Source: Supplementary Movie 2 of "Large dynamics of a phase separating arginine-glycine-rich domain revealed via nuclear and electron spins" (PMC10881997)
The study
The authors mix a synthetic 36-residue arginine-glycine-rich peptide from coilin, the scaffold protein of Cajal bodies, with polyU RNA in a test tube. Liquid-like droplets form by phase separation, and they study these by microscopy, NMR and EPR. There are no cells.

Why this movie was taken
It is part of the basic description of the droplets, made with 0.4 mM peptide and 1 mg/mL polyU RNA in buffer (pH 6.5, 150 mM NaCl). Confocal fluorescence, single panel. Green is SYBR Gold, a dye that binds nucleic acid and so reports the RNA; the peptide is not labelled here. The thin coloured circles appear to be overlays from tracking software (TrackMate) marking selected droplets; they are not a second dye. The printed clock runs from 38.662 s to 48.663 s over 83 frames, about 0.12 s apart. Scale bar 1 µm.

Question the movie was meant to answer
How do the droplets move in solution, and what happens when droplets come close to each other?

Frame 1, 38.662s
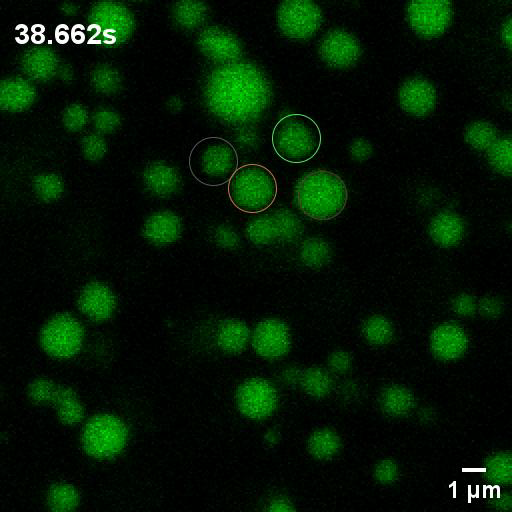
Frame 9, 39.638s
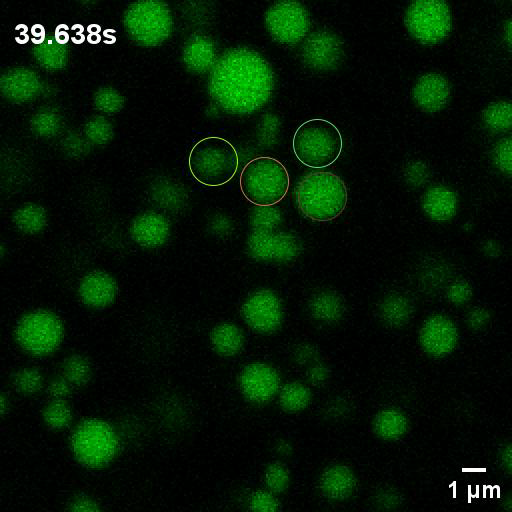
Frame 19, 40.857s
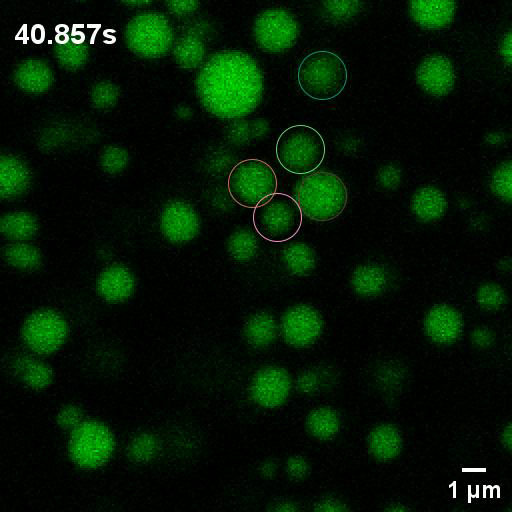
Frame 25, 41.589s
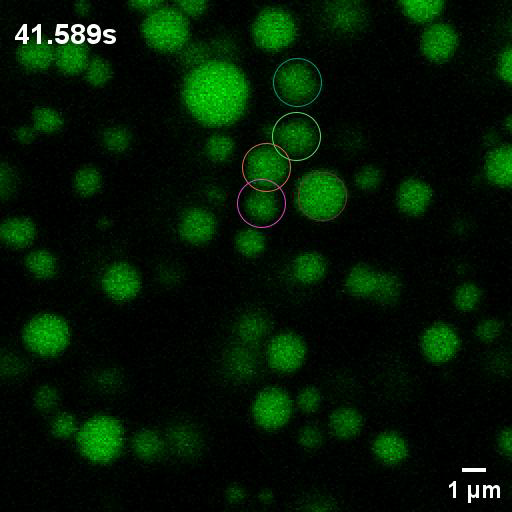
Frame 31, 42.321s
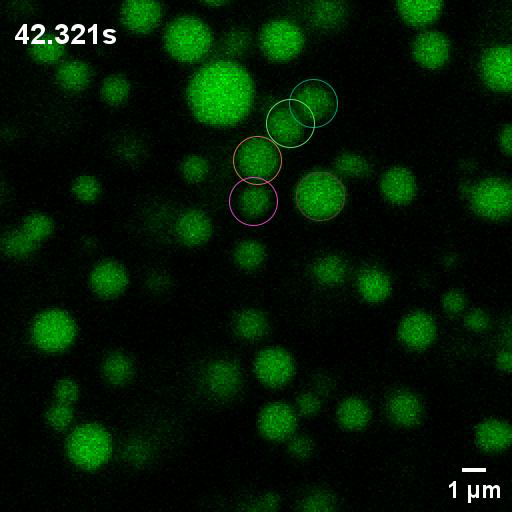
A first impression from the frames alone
Encounters are frequent but none ends in a convincing fusion, so the droplets seem kinetically stabilised against coalescence. Seen in the frames: many pairs close to outline contact and reopen. The apparent mergers right of centre (frames 31 and 49) later reopen, and the left-of-centre one (frames 73-75) gains neither size nor RNA signal. The notes give the same median diameter at start and end. Inference: at this crowding and mobility, diffusion-limited encounters should recur every few seconds per droplet. A freely coalescing emulsion would therefore coarsen visibly in 10 s and would hardly have survived the time before imaging. Fusion efficiency per encounter is therefore probably low. Possible causes are net surface charge, a slowly draining film, a peptide- or RNA-rich skin, or a slowly relaxing network. Round shape alone does not prove fast fusion. Depth overlap inflates the count of apparent contacts.

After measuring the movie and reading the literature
RNA–peptide droplets touch often but rarely merge
Tiny droplets of RNA and a coilin peptide repeatedly come together and drift apart, with no clear merger in 55 close encounters over 10 seconds, which is what the authors made this movie to show; why they do not merge was not tested.

These droplets are a crowded suspension of RNA-peptide liquid, and the question is whether they merge when they meet. No clear merger was found in 55 close encounters between bright droplets (47 distinct pairs) in 10 s. In 35 of the 55 both partners visibly separated again in focus, after a median contact of 0.73 s. Ten encounters ended because a track was lost; in nine of these the surviving droplet failed to grow as fusion requires, and in the tenth fusion would have been too small to measure but the partner visibly faded from focus.

Limits come first in judging this. My merger test caught three of five synthetic fusions and gave three false hits among 82 close pairs. Small droplets absorbed by large ones could escape. The median diameter of bright droplets rose by 7%, although 21 droplets followed for long grew by a median of only 1%. Movie 1 agrees (no clear fusion in 93 encounters) but 31 of its encounters lost a track and at least three remain ambiguous.

Depth illusion is not the main answer for bright droplets: they exclude one another in projection, while superposed unrelated frames overlap. True surface contact nevertheless needs 3D imaging.

The reader's kinetic inference largely holds. With measured diffusion and an assumed 1.5 µm slab, a freely fusing suspension would halve its droplet number in roughly 9 s, uncertain about twofold. The observed loss was 3% for all droplets and 8% for bright ones. Fusion per encounter is probably below about 5-9%.

The cause is untested. Net charge, slow relaxation, film drainage and a skin all remain open; neither movie varies salt or composition. A related RG-peptide/polyU system was reported as both negatively charged and gel-like at low salt, so it does not choose between the first two.

The paper already reports the observation. Its text describes frequent encounters, twins that often cannot fuse, and a colloid-like cluster phase stabilised by small negative charge. Figure 1e marks unfused pairs, Figure 1f shows unfused strings at three days, and the movie legend names the inability to fuse. What remains new is only quantification: the encounter count, a rough fusion limit and the depth control. One loose end is that Movie 2 shows no strong excess of pairs at contact, unlike Movie 1. The finding is real, ordinary and in the source paper.

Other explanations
1. Slow internal relaxation or gel-like droplets (about 30%): contacts last about 0.7 s, perhaps too short for a neck. For: [RGRGG]5/polyU condensates behaved as elastic gel particles without added salt and liquefied with NaCl; unfused strings after 3 days. Against: fast nanosecond glycine motion in the source, which does not set bulk viscosity.
2. Slow film drainage or interfacial skin (about 20%): untested. One line scan in Supplementary Fig. 1 shows no obvious rim but cannot resolve a thin skin.
3. Depth overlap as the whole explanation (below 10%): contradicted for bright droplets by the superposed-frame null; it does explain some dim cases, more so in Movie 1.
4. Missed fusions (about 10%): control sensitivity 3 of 5; a small droplet absorbed by a large one adds only about 4-8% in diameter; bright-droplet median rises 7%.
5. Exchange with other depths holding the count steady: possible for counts, not for the 35 encounters seen to reopen.

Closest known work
PMC10881997 (source, opened): nearest; same movie, same observation and an electrostatic explanation among the reader's candidates. Left as new: only the counts, a rough fusion limit and the depth-overlap control.
PMC11053090 (opened, passages): RG-rich peptide with polyU, negative, gel-like at low salt; other peptide and buffer, and I saw no encounter count.
PMC11788481 (opened, passages): simulations of multidroplet states that fail to fuse through slow sticker exchange; different mechanism, no electrostatic test.
PMC8811844 (abstract only): arrested coalescence of FUS condensates.
PMC12548355 (abstract only): theory of coarsening suppressed by charge asymmetry.
Reference 12 of the source was searched for, not found and not read.

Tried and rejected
Watershed sizes (first check only). Size-step fusion test: found 1 of 5 injected fusions because tracks break at merger. Contact threshold <0.05 µm: half-maximum radii place contact near 0.2-0.3 µm. Fusion-test hits: 3 in Movie 2 rejected by eye; 6 in Movie 1 gave no convincing fusion, 572/351 left ambiguous. A check opened an unrelated paper by a wrong identifier and is not used.

